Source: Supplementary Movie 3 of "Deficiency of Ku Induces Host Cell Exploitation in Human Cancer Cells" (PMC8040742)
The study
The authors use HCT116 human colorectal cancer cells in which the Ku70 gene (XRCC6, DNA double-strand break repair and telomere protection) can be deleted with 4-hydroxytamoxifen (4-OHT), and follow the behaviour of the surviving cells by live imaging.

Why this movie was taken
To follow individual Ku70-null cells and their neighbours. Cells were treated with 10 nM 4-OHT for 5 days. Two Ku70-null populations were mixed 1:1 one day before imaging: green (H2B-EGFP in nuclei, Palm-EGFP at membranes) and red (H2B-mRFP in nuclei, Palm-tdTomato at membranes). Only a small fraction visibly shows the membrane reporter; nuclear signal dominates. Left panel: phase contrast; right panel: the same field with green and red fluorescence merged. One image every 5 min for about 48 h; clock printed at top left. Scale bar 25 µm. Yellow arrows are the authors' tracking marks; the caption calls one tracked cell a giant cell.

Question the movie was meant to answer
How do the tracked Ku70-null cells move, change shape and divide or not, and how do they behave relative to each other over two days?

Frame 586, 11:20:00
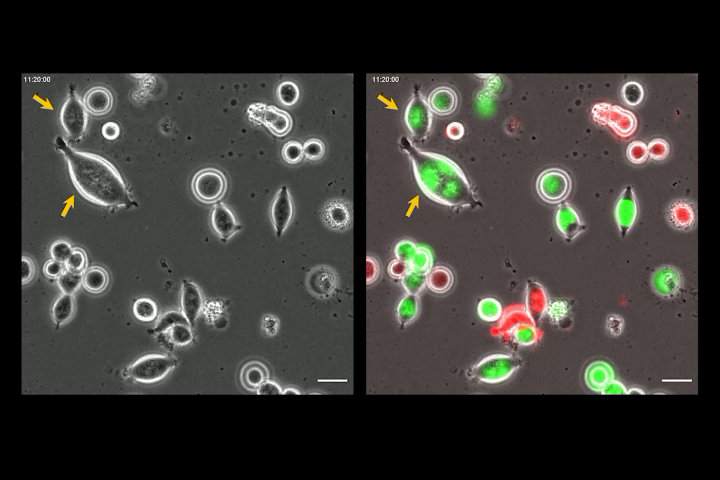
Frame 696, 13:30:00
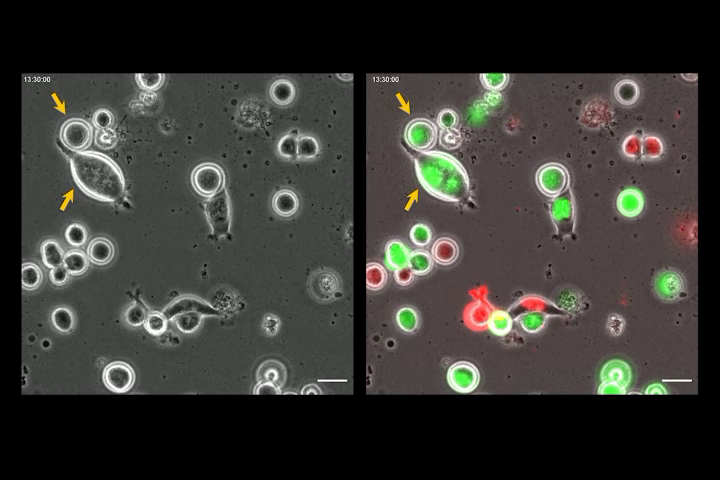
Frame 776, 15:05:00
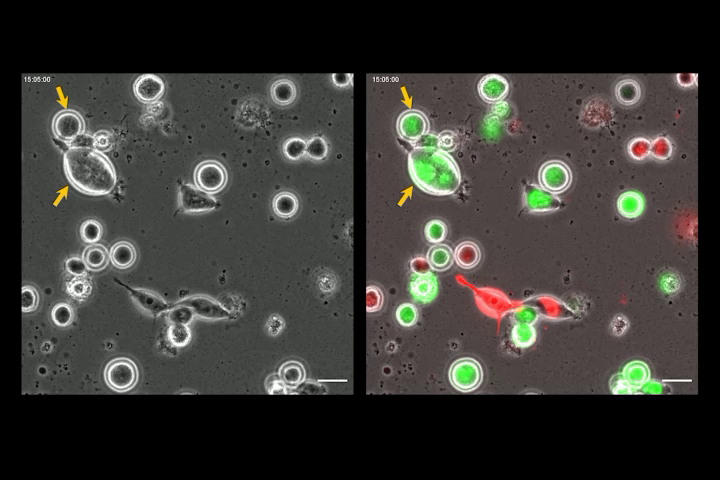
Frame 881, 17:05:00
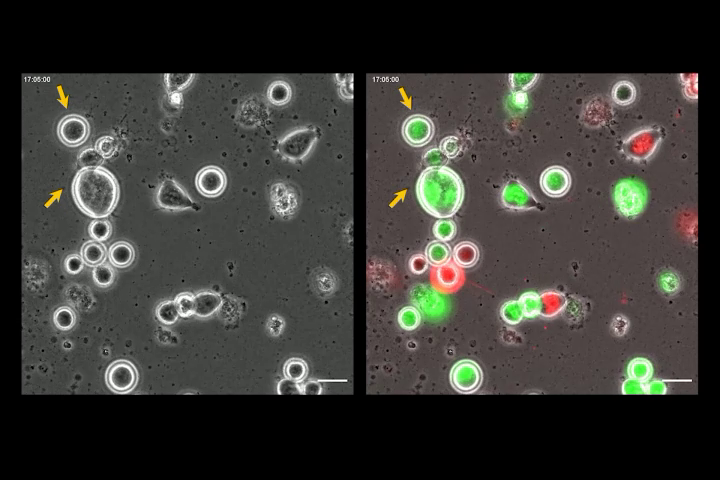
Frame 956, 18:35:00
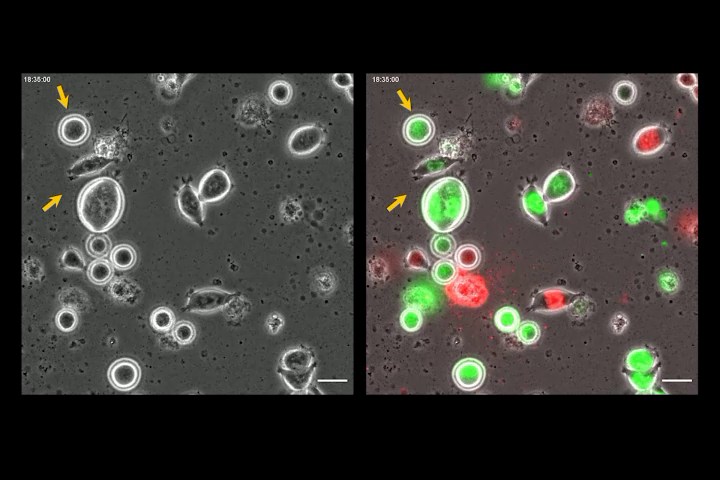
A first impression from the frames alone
No visible cleavage ends in lasting separation: all three clear ones rejoin, on very different schedules. Seen: the mRFP daughters stay paired about five hours before sharing one outline; the first three-way EGFP split is one cell after about 1.6 h; the second tracked cell rejoins after about 3.5 h. A fourth EGFP cell indents and rounds again within about 20 min (16:15-16:35), a weaker case. Inference: the block in these cells may lie largely at completion of cytokinesis rather than at mitotic entry or chromatin separation, and this could be a major source of giants. The five-hour delay is late for simple furrow regression, so sister fusion or a chromatin bridge holding abscission open are both worth testing. The sample is one field.

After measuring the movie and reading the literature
Dividing Ku70-null cells pinch apart, then rejoin
In films of Ku70-deleted colon cancer cells, all six divisions that could be followed (five in this field, one in another) ended with the daughters back inside one outline after roughly 45 minutes to five and a half hours; no film of normal cells exists to say whether losing Ku70 is the reason.

Two tests this finding needs could not be run: there is no Ku70-positive control movie, and nothing in the images marks whether daughter cytoplasm stays connected. Cause and mechanism are therefore untested. One check came out against a simple reading: in Movie 1 two plainly separate cells also merge into one outline.

What is seen is solid. In this field, five of five cleavages end with the daughters in one outline. The mRFP cell divides at 10:35-10:40; its daughters stay in contact until a narrow neck opens at 16:05-16:15, with nuclear distance peaking at 26 pixels and falling to 12. The lower EGFP cell splits three ways at 19:10 and is one by 20:55. The tracked EGFP cell splits three ways at 26:20; two parts merge near 27:45 and the last near 30:00, partly hidden by debris. The first reader missed a three-way split at 22:55 that is whole by 24:30, and an asymmetric pinch at 07:45 reversed by 08:30, which may be an aborted cleavage. Movie 1 adds one more, making six of six in two fields. One Movie 1 pair stays apart until one cell dies, but its origin was not seen.

The most likely explanation is incomplete cytokinesis with late regression. Five hours is not too late: binucleation 4.6-12 hours after anaphase is published for cells with chromatin bridges (PMC3343085). The first reader's view that the fault lies mainly at the end of cytokinesis is too strong, because three of five splits are three-way and one leaves the chromatin on one side. True fusion is a real rival given a check. No chromatin is resolved in the stretched gap, which does not exclude a thin bridge.

A culture effect must also be weighed. Cells across the field round up until about 19 h, then respread abruptly, and Movie 1 changes at the same frame. Poor adhesion alone can stall abscission (PMC5823655), although two events occur after respreading began.

The paper's caption already reports the tracked cell's failed cytokinesis with three daughters joined, and Movies 4 and 8, Fig. S3B and Fig. S5D-E show related failures; Fig. 1 shows no divisions. The other four events, their timing and any rate were not found in what I read. This is a confirmed, somewhat enlarged observation of a known kind, of low interest until controls are scored.

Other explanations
A) True fusion (or one cell entering another) after the daughters had separated: about 25%. For: in Movie 1 two EGFP cells, clearly apart at frames 801-1031, come together by 1056 and share one oval outline by 1116-1231; two full outlines for hours in event 1. Against: constant contact and a visible neck in event 1. No continuity marker.
B) Shared adhesion or imaging stress as a substantial contributor, not exclusive of the others: about 35%. For: bright-halo fraction rises from 0.84% (frames 1-100) to 2.79% (801-900) and falls to 1.59% (1001-1100); Movie 1 falls from 7.41% to 5.21% at the same frame, r = 0.77, with the same focus dip and respreading. Non-adherent fibroblasts stall before abscission (PMC5823655). Against: events 3 and 4 happen after respreading began; most of those fibroblasts later separated instead of regressing. The halo fraction also responds to focus, so it is an index only.
C) Chromatin bridge holding the connection, a sub-mechanism of the best explanation: about 30%. For: matches PMC3343085. Against: no H2B above background in the stretched gap; a thin bridge would not show in this 8-bit compressed file; Ku70 loss without significant telomere-length change is reported (PMC10374653, abstract only).
D) Overlap or focus artefact: under 5% for events 1, 2 and 4, perhaps 15% for the last step of event 3.

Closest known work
Nearest opened: PMC3343085 (passages). Same: late furrow regression and binucleation, 4.6-12.0 h after anaphase, with telomere or break damage. Differs: mammary cells, visible bridges, no Ku loss. What is left as new: four unreported events in a Ku70-null HCT116 field, their timing, and the three-way form in three of five.
PMC5823655 (passages): adhesion and traction needed for abscission; fibroblasts, most separate after re-adhesion.
PMC8040742 (source): already reports failed cytokinesis with rejoining in these cells.
Abstract or opening only, not opened: PMC6721694 (heat, multipolar divisions, cytokinesis failure and fusion), PMC4891019 (abscission failure and regression under chrysotile), PMC10374653 (conditional Ku70 knockout).

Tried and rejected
Looked for lasting sisters: top-right red pair and bottom-right EGFP pair come from the field edge without a seen division; not counted either way. Looked for an H2B bridge: none resolved. Discarded corrupted distances at frames 566-596. Checked duplicates (none) and the focus dip at about frame 1000 (present in both movies). Denser survey of Movie 1 (about 33 min) and Movie 5 (about 30 min): no further division with a clear parent and a followed end; short events could be missed. Measurements against my reading: separate cells merging in Movie 1, which lowered regression from 75% to 60%; the possible lasting pair in Movie 1; the shared rounding and respreading.

